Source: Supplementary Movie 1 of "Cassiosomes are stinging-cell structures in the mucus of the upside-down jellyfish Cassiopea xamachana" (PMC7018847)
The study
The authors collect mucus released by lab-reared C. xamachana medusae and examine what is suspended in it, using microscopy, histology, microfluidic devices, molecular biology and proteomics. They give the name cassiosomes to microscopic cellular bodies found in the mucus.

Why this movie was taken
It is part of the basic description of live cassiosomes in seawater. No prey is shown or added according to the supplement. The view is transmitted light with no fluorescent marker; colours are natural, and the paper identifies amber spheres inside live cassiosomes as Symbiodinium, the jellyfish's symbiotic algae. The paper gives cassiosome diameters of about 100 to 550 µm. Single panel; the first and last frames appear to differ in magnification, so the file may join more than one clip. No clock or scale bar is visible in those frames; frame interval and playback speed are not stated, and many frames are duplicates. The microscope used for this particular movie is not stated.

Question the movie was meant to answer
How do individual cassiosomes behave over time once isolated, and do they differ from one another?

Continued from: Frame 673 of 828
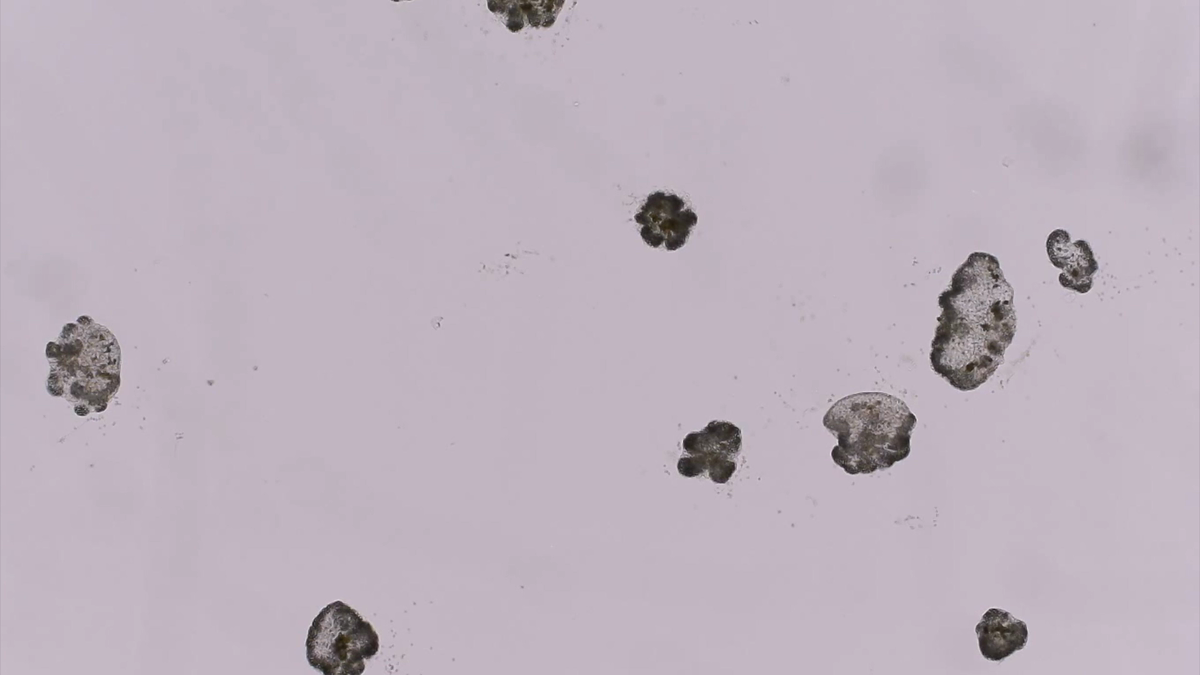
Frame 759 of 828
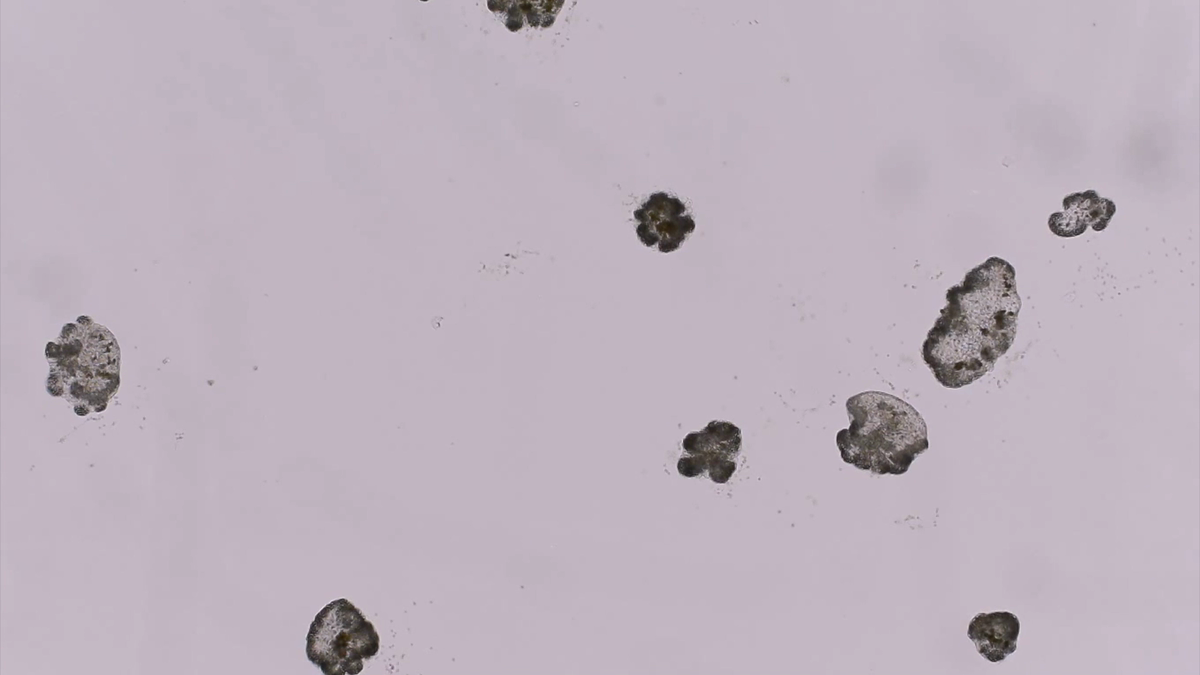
The cassiosomes behave differently even in the same seawater, and the small three-lobed body is the clearest spinner: it turns steadily clockwise by about 200°, more than half a turn, while its midpoint wanders by no more than about a tenth of its width. A fine thread at its edge stays put as the lobes sweep past, so the body turns past its surroundings rather than with them. The small curved body turns anticlockwise by about 80° while its midpoint moves about two-thirds of its length on a bent course, a thrust-plus-torque start to circling. The domed body turns clockwise by about 30° with a small drift, the large oval beside it pivots clockwise by about 15° almost in place, and the ringed body by less than 10°. Nearby specks mostly hold position, so one shared eddy is unlikely and ciliary drive remains the best explanation, though close neighbours could push each other through local flows.

The four-lobed body and the far one-sided body do not measurably turn. The three-lobed spinner fits my guess that even lobes favour spinning in place, but the slow ringed body and the still one-sided one, whose dome and lobes resemble the turning one's, show that lobe layout alone does not set the motion. Adhesion to glass or mucus, or idle or balanced cilia, could hold a body still. No body visibly contracts or switches mode.

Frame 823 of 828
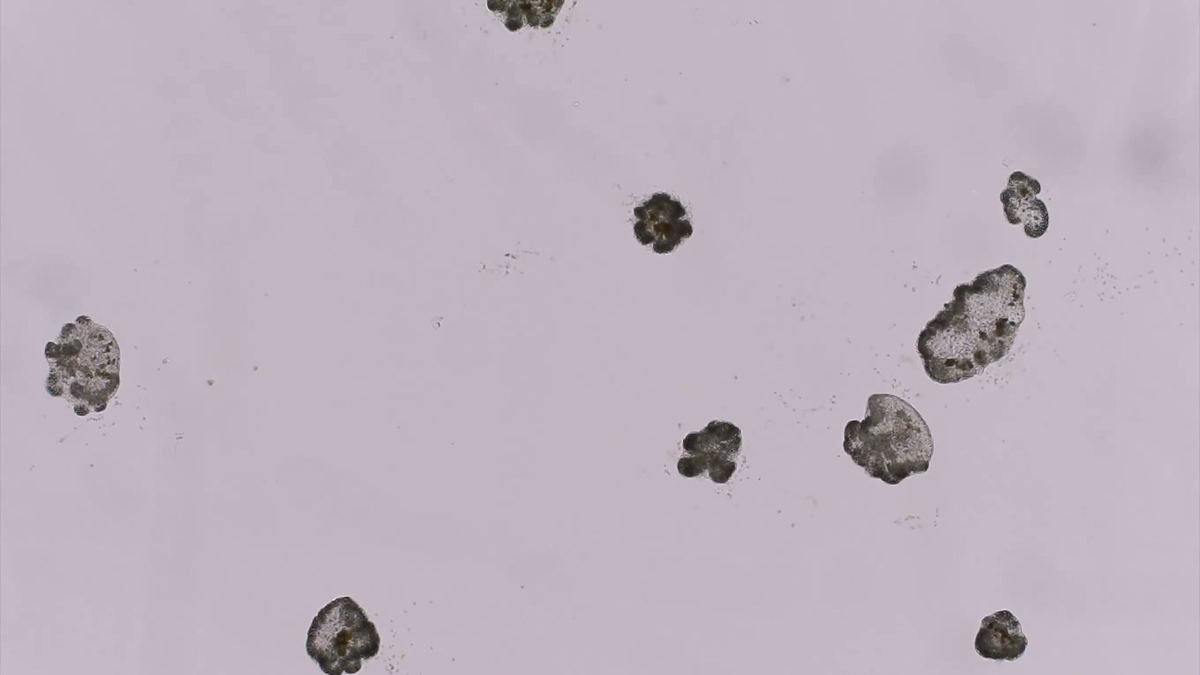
The cassiosomes keep their individual ways of moving, and the small three-lobed body completes a full clockwise revolution in place, turning another 170-175° at much the same pace with its midpoint still nearly fixed. Its torque, probably ciliary, is therefore sustained and almost unmixed with thrust.

The small curved body now looks clearly like a circler. It turns anticlockwise by about 95° while its course bends by a similar amount, from upward to downward, so its prominent lobes keep their place relative to its heading. Including the previous interval, it has turned a little under half a revolution along an arc about half its own length in radius, as a fixed, lopsided drive would produce.

The large oval pivots another 10-15° clockwise, the domed body about 25° and the ringed body several degrees. A spinning body would tend to turn its neighbour the opposite way, so the shared sense of oval and dome suggests that neither is simply driving the other, although the oval and the oppositely turning curved body could still interact. A lobe of another, mostly hidden cassiosome dips into view and withdraws, so that one moves too. Stationary specks again weigh against an eddy.

The four-lobed and far one-sided bodies remain still. Over this short clip, each body's behaviour looks persistent; none clearly changes mode, and adhesion versus inactive cilia remains unresolved.

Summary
Cassiosomes are small stinging-cell-bearing bodies that move without the parent medusa. Published work on a related species attributes this to cilia (PMC10826341); cilia are not resolved here, so ciliary drive is inferred. Dense, beaded lobes, probably rich in nematocytes, surround a paler core, and the lobes keep their order as each body moves, so each turns as a stiff unit rather than by contraction.

In frames 141-263, titled random motion, two bodies glide; the larger turns clockwise throughout, about 80°, while the smaller turns 40-50° anticlockwise only partway through. In frames 315-423, another spins anticlockwise through a little over 150°, its midpoint following a tight arc. In frames 475-603, a compact body near a motionless *Artemia* nauplius circles for about one and a quarter turns, its spin matched to its heading. In frames 673-823, neighbours sharing one dish differ: a three-lobed body spins a full turn clockwise in place, a curved one follows half a circle anticlockwise, several pivot slowly clockwise and two do not turn. Mostly stationary specks argue against one shared eddy. Steady thrust and torque in different proportions could produce most of these motions.

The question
The movie answers partly. Isolated cassiosomes do move persistently and do differ: mainly gliding (141-181), spinning (315-423) and circling (475-603). The shared-dish clip (673-823) is the best comparison, because bodies in the same water spin, circle, turn in different senses or stay still. They also vary in size, lobe layout and apparent algal content.

It does not show whether these differences last. Clips are short, real time is unknown, and the authors chose examples of each mode. The smaller body of the first pair starts and stops turning within one clip, but no body clearly switches between the titled categories. Speeds, lifespan and the cause of the differences remain unanswered.

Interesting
1. Spinning and circling may be one behaviour. Path radius is near zero for the three-lobed spinner (673-823), about 0.2 body widths for the titled spinner (315-423), about half a body length for the curved body (673-823) and about 1.2 widths for the circler (475-603), where spin and heading stay matched. This suggests a fixed, lopsided drive without steering; moderate confidence. Image the cilia at high speed with tracer beads, map them by tubulin staining, and repeat away from glass.

2. The nauplius beside the circler stays motionless, with tissue drawn away from its cuticle (475-603). In the paper's dish assays, nauplii among cassiosomes lie almost still 60 s later while those in plain seawater keep swimming, so it may have been stung; but no contact is seen and prior death or moult is possible; low confidence. Film live larvae with and without cassiosomes, then look for discharged nematocysts on them.

3. Two bodies with one-sided lobes and a dome behave differently: one turns by over 50° while the other does not turn (673-823). The difference is clear, its cause is not; adhesion, idle cilia or age could explain it. Gently free the still body with a pipette, check its ciliary beat, and follow individuals for hours.

